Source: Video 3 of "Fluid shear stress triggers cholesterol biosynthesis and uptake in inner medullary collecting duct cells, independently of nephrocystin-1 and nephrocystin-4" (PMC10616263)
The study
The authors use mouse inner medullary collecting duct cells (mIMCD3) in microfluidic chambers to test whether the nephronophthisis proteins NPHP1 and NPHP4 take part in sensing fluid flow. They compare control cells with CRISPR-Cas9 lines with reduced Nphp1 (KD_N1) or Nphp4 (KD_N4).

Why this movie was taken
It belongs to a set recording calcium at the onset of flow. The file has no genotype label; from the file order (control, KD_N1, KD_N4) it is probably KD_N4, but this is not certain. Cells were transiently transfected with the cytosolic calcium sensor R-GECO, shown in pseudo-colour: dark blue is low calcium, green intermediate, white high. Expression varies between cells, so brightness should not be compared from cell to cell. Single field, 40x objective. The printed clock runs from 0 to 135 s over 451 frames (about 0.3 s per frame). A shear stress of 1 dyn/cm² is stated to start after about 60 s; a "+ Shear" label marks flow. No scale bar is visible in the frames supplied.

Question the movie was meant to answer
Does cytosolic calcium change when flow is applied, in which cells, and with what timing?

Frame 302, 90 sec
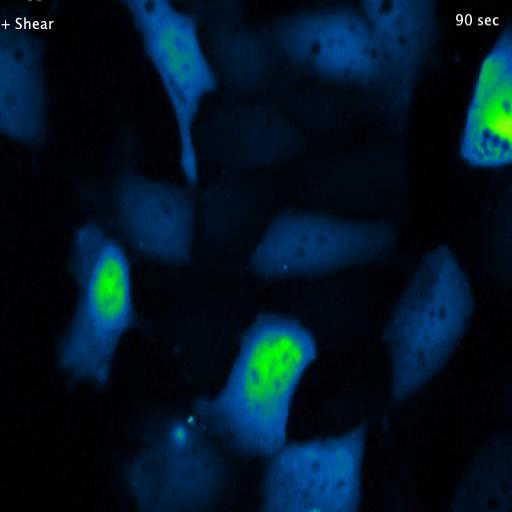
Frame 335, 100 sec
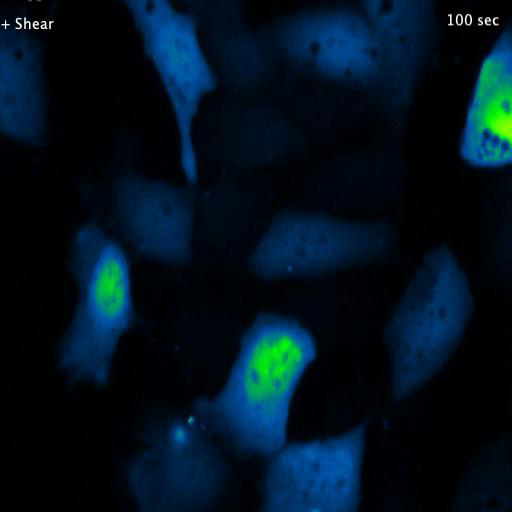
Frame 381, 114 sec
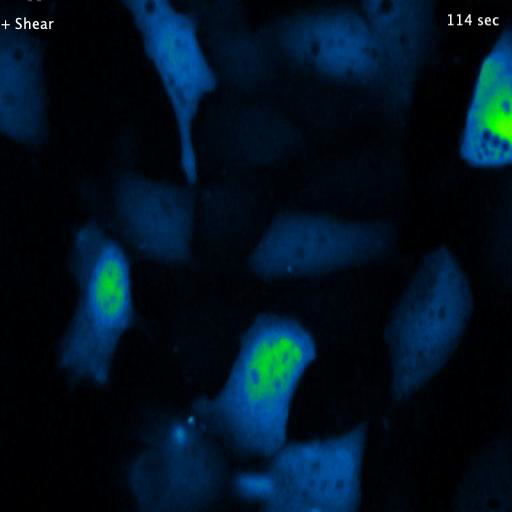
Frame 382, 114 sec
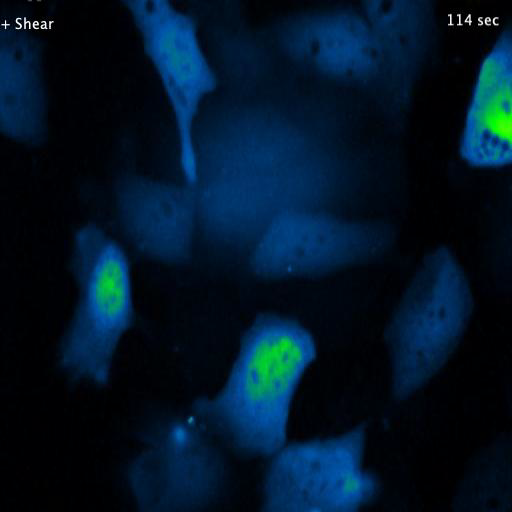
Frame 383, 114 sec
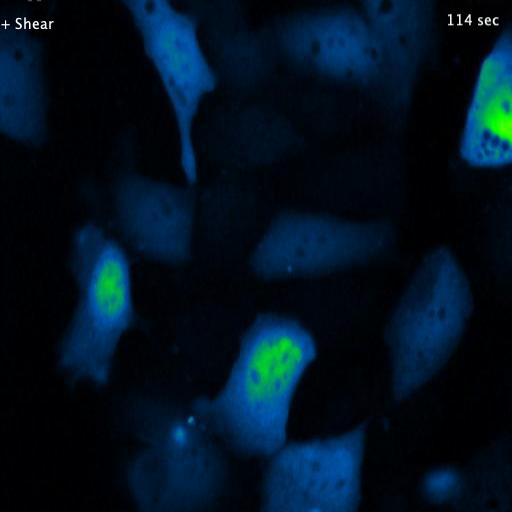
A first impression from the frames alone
A weak second volley of calcium rises, about 34-43 s after flow, seems to run from upstream to downstream. The notes record these late rises one cell at a time: left-edge cell near 94 s, cell beside the specks near 96 s, top-centre cell near 97 s, vacuolated cell near 101-103 s. Put together, the order matches the cells' positions along the flow, since particles move from the left-edge cell's side toward the vacuolated cell's side. This could be a second round of signalling carried by a released messenger such as ATP in the slow fluid at the cell surface, or passed through unlabelled cells between them. The first volley is only partly ordered: left-edge cell and cell beside the specks near 68 s, spindle-shaped cell near 71 s, its weak neighbour near 72 s. Its vacuolated cell (71-72 s) rises well before the top-centre cell (81 s). Two of the four late rises are only about a tenth, so chance ordering is a serious alternative.

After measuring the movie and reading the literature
Late calcium bumps do not follow the flow
Seven of thirteen measured kidney cells show a second, mostly small calcium rise about half a minute after flow starts, but with all seven included the rises do not run from upstream to downstream, although some cells may rise roughly together.

First, what could not be tested: the flow was not reversed in this field, and there is no apyrase, gap-junction block or raw file. What follows is timing in one field; cause is inferred.

Flow over kidney tubule cells can make them release ATP, so a late round of calcium rises sweeping downstream would be sensible. Are the rises real, and do they sweep? The rises are real: all four cells named by the reader show one after a shared background is removed, with peaks at 92.7, 95.7, 96.6 and 97.5 s, in order along a left-to-right flow. The last time shifts to 101.7 s with another background.

The sweep fails when every cell counts. Seven of thirteen measured cells rise in the window. A dim cell abutting the top-centre cell on its downstream side has the largest relative rise, 25%, starting at 87.6 s, before all four; difference images show it brightening up to a sharp border. Across the seven, position does not predict onset (rho 0.07, p 0.44) or peak (rho 0.25, p 0.30), nor does it with other backgrounds. Injected ordered bumps are recovered, but seven events could hide a weak tendency, and the first volley trends weakly downstream (rho 0.50, p 0.14).

The simplest cause is repeated pulsing cell by cell. Eight of thirteen cells peak more than once after flow, one of them five times, and at least three peak before flow. Full independence is not shown, however. Half the cell pairs (14 of 28) co-vary within 2.4 s, more than shifted traces give (p 0.005), and four of seven onsets fall within 1.2 s; two other synchrony tests are null (p 0.29; p 0.17). Loose co-activation near 94 s, or imperfect background removal, therefore remains possible. It would be near-simultaneous, not a downstream sweep.

The other movies do not show a significant sweep: KD_N1 rho -0.05 with ten cells; the control has only four regions (rho 0.89, p 0.16) and its debris changes direction.

One caution: at frame 196 all 13 measured cells step up by 9.2-10.5 display units regardless of brightness. A shared additive step is hard to explain as calcium and might shorten apparent response times; that was not tested on the authors' data.

The paper scores only first-response delays. Asynchronous oscillations are known in MDCK cells, and oscillations in a subset of collecting-duct cells in vivo. The bumps are ordinary; the directional volley is a selection effect.

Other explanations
1. Loose co-activation at 93-95 s, through unlabelled cells or a shared disturbance: about 22%. For: 4 of 7 onsets within 1.2 s; 14 of 28 pairs, p 0.005; a large out-of-focus clump crosses at 93.6-93.9 s. Against: summed-trace p 0.29, mean correlation p 0.17; x=395 (87.6 s) and left-edge (90.6 s) start before it; the mid cell near the clump's path does not rise; clustering was noticed after the fact.
2. Messenger carried downstream by flow: about 6%. For: the chosen four are in order, apparent speeds 53, 180, 176 px/s, comparable to particles; first volley trend rho 0.50. Against: 3 of 7 cells break the order, x=395 most of all; onset rho 0.07; mid-left, mid and right show no robust rise.
3. Optical or display artefact making the bumps: about 5%, or part of the smaller ones. For: real additive step at 58 s, shared changes at 88-102 s, and weak rises that depend on background. Against: left-edge, top-centre, x=395, speck and vacuolated rises persist under all three backgrounds, and the x=395 change stops at a sharp cell border.
4. Debris passage causing the other repeat events: not tested.
The remaining few percent is a weak order that seven events cannot reveal.

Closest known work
Nearest: PMC13244296 (opened, passages): asynchronous calcium oscillations among neighbouring MDCK cells. Same: unsynchronised pulses in a renal epithelial line. Differs: no flow, another line, 6 cells plotted.
PMC10750190 (opened, passages): spontaneous oscillations and intercellular waves in NRK cells without flow, contiguous groups in near unison, about 1 min per oscillation. Fits the co-activation rival; differs in timing and flow.
PMC3797415 (opened, passages): connexin-30/ATP-dependent flow responses in perfused mouse collecting duct and oscillations in a subset of cells in vivo; it states that propagation and synchrony were not addressed. Makes the ATP idea plausible, does not show it here.
PMC12153901 and PMC7334031: seen in search only, not opened.
Left as new: no supported directional effect; only repeat pulses in one mIMCD3 KD_N4 field under flow, a minor variant of known oscillations.

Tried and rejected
Rank tests along x and y on peak, onset and half-rise, and with three background choices: none significant. Pairwise lag against distance: r 0.31, weakly positive, with some pairs lagging 6-8 s the wrong way. Full independence: not upheld by the pairwise test (p 0.005), though the summed-trace and mean-correlation tests are null. Debris as a single trigger: a clump at 93.6 s, but two cells start earlier. Pure pedestal artefact: rejected for the five larger rises, open for the weakest. Limits: compressed 8-bit pseudo-colour, clipping at zero before 58 s, few cells, faint reference cells that may carry signal.

